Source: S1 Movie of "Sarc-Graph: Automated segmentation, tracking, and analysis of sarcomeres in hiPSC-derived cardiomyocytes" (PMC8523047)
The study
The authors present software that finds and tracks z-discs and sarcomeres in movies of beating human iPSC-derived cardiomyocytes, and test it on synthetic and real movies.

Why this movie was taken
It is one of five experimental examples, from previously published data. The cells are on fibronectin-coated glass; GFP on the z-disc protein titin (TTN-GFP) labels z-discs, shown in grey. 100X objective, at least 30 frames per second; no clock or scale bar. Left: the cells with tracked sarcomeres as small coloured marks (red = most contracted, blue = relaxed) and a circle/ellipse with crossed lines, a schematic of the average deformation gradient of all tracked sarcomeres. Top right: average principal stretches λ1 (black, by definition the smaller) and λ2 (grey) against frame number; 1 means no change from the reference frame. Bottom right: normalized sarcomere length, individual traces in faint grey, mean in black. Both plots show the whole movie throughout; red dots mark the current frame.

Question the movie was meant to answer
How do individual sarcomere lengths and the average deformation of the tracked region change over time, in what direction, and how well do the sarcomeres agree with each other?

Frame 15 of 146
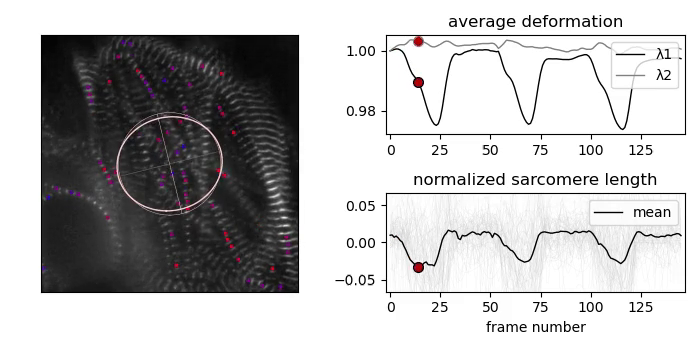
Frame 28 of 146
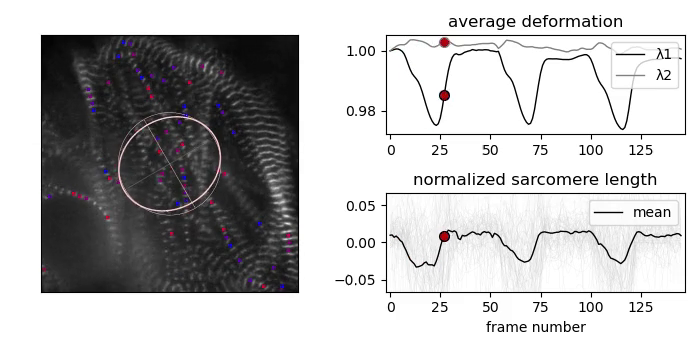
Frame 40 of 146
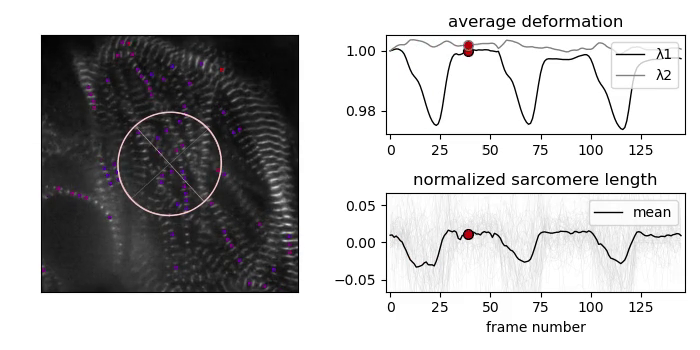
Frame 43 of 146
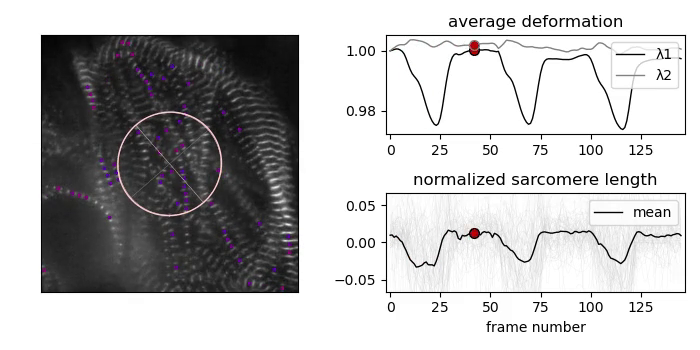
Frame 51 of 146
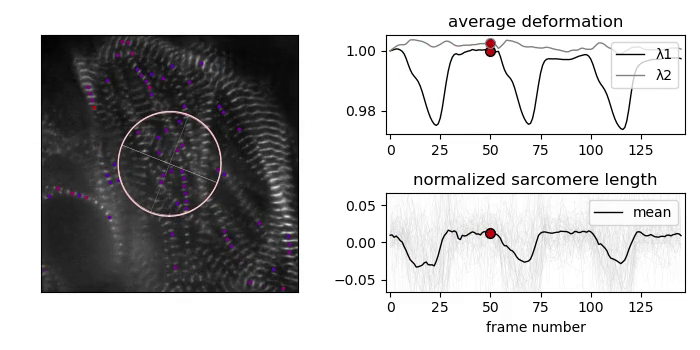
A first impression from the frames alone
The neighbouring cell's row is divided: its sarcomere nearest the main cell shortens early, the rest about ten frames later. Seen: in all three beats the sarcomere closest to the main cell shortens while most of the row stays intermediate or long. The rest contract only near or after the main cell's peak and are the last tracked row to release. Inference: the row may be activated at the junction side first, or the rest may be held stretched by its stronger or earlier partner and shorten only when the load drops. The second would mean one cell's relaxation permits its neighbour's visible shortening. The near-junction evidence rests on a single sarcomere.

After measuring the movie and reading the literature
Part of one sarcomere row stretches, then shortens
In all three heartbeats filmed, the far part of one curved sarcomere row beside a large heart muscle cell is first pulled longer and reaches its shortest length six to eight frames after the large cell, while the part nearer that cell shortens earlier.

What cannot be tested comes first: this movie has no calcium, force or membrane label, so cause and cell borders are open. That the row belongs to a neighbouring cell is inferred from its shape. The evidence is one row and three beats.

In that row the division is real. The coloured marks agree with the reader: the near mark follows the main cell by two frames, the far marks together by seven. Because colours come from smoothed, gap-filled traces, I tracked the z-discs directly. In 3 of 3 beats the far four-sarcomere span lengthens by 0.9-2.2%, then shortens by 6.0-7.4%; it is shortest six to eight frames after the main cell's peak. The early and late averages lie outside the resting range in every beat, though two of the early stretches only just, and the contrast is the largest of 146 time shifts. In-plane bending is too small to explain it.

The reader's details need correction. The three sarcomeres nearer the main cell reach half-shortening 2.5-5.5 frames late, and a pair further down the arc is nearly in phase. It is a gradient, not one sarcomere against the rest, and the marked near sarcomere is not the row's end. In beat 1 the near span stays short as late as the far one. Displayed motion is held and jumps, which limits timing to one to three frames.

The reader asked whether a partner holds the row stretched until its load drops. Some timing supports this: 55-84% of the far span's shortening comes after the main cell's peak. The direction does not support the main cell as that partner. It lies to the right, but the measured discs on the upper arc move left early in each beat, as does haze left of the row. Contraction to the left, perhaps out of frame, with early shortening in the near part, is simpler. The far span also starts to shorten before the main peak. Delayed activation, tilt and intrinsically slow sarcomeres remain possible.

No clearly comparable row was found in the other four movies, but that survey used colour marks only and is weak. The source paper says E1 is not perfectly in sync and pools the traces in Fig 7; the supplements do not localise the pattern. Tug-of-war among sarcomeres in such cells is published. What is left as new is the repeated local order, a new case of a known kind.

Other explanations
1. Activation delay along the row or between cells (about 0.18). For: graded delay, 3 of 3 beats. Against: at 30 fps, 7-12 frames is about 0.23-0.4 s over tens of micrometres, much slower than ordinary conduction (established knowledge; 30 fps is only a stated minimum, so the delay could be shorter). A poorly coupled cell is not excluded.
2. Passive buckling, recoil or tilt (about 0.12). For: curved, hazy row; sideways movement of about 1 px; the mid-span offset changes from 0.92 px at rest to 1.58 early and 1.35 late. Against: path and chord differ by at most 0.23 px, while length changes by about 1.6 px between rest and late, so in-plane bending does not explain it. Tilt cannot be tested in one focal plane.
3. Overlay, smoothing or codec artefact (about 0.06). For: colours come from smoothed, gap-filled traces and displayed motion jumps. Against: independent z-disc positions give the same order in 3 of 3 beats, beyond the resting range.
4. Intrinsically slow far sarcomeres, no partner needed (about 0.04 alone). Against: does not by itself give the early stretch; cannot be excluded as a contributor.

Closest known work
Nearest: PMC13574337 (opened, passages read; eLife 2026). Same: hiPSC-cardiomyocyte sarcomeres in series compete, some lengthening while others shorten, more so on stiff substrates, with heterogeneity from static to stochastic. Differs: single cells on patterned gels. Left as new here: one contiguous group with the same stretch-then-late-shortening order in 3 of 3 beats, graded along a row beside a larger cell.
PMC6485312 (opened, passages read; SarcTrack, origin of E1/E2): fits sarcomeres separately to allow asynchrony; passages read do not describe this row.
PMC8523047 (source, read in part): general asynchrony only.
PMC12143780 (abstract only): early local contraction in frog muscle starts a mechanical extending wave; different tissue.
PMC10716988 (abstract only): uncoordinated wall motion from activation delay, organ scale.

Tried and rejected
Colour traces alone: too noisy for timing. Single sarcomeres under markers (e, f, g, j-k): too noisy, replaced by longer spans; the d-g span uses noisy disc g and is not relied on. 'Main cell holds the row stretched': wrong direction of movement, 3 of 3 beats. 'One near sarcomere against the rest': graded instead. In-plane bending: too small. My first report stressed that shortening starts before the main peak; the new measurement shows that most of it (55-84%) comes after, so that argument is narrowed. Near-span late means vary between beats (-6.6, -2.3, -1.4%), so the near span overlaps the far one in beat 1. Pair m-n lengthens 18-24% while n-o shortens about 20%; m and n may lie on different strands, not pursued. Patch flow uses a 0.5 px grid; main-cell edge and right-haze patches hit or neared the search limit and were not used.

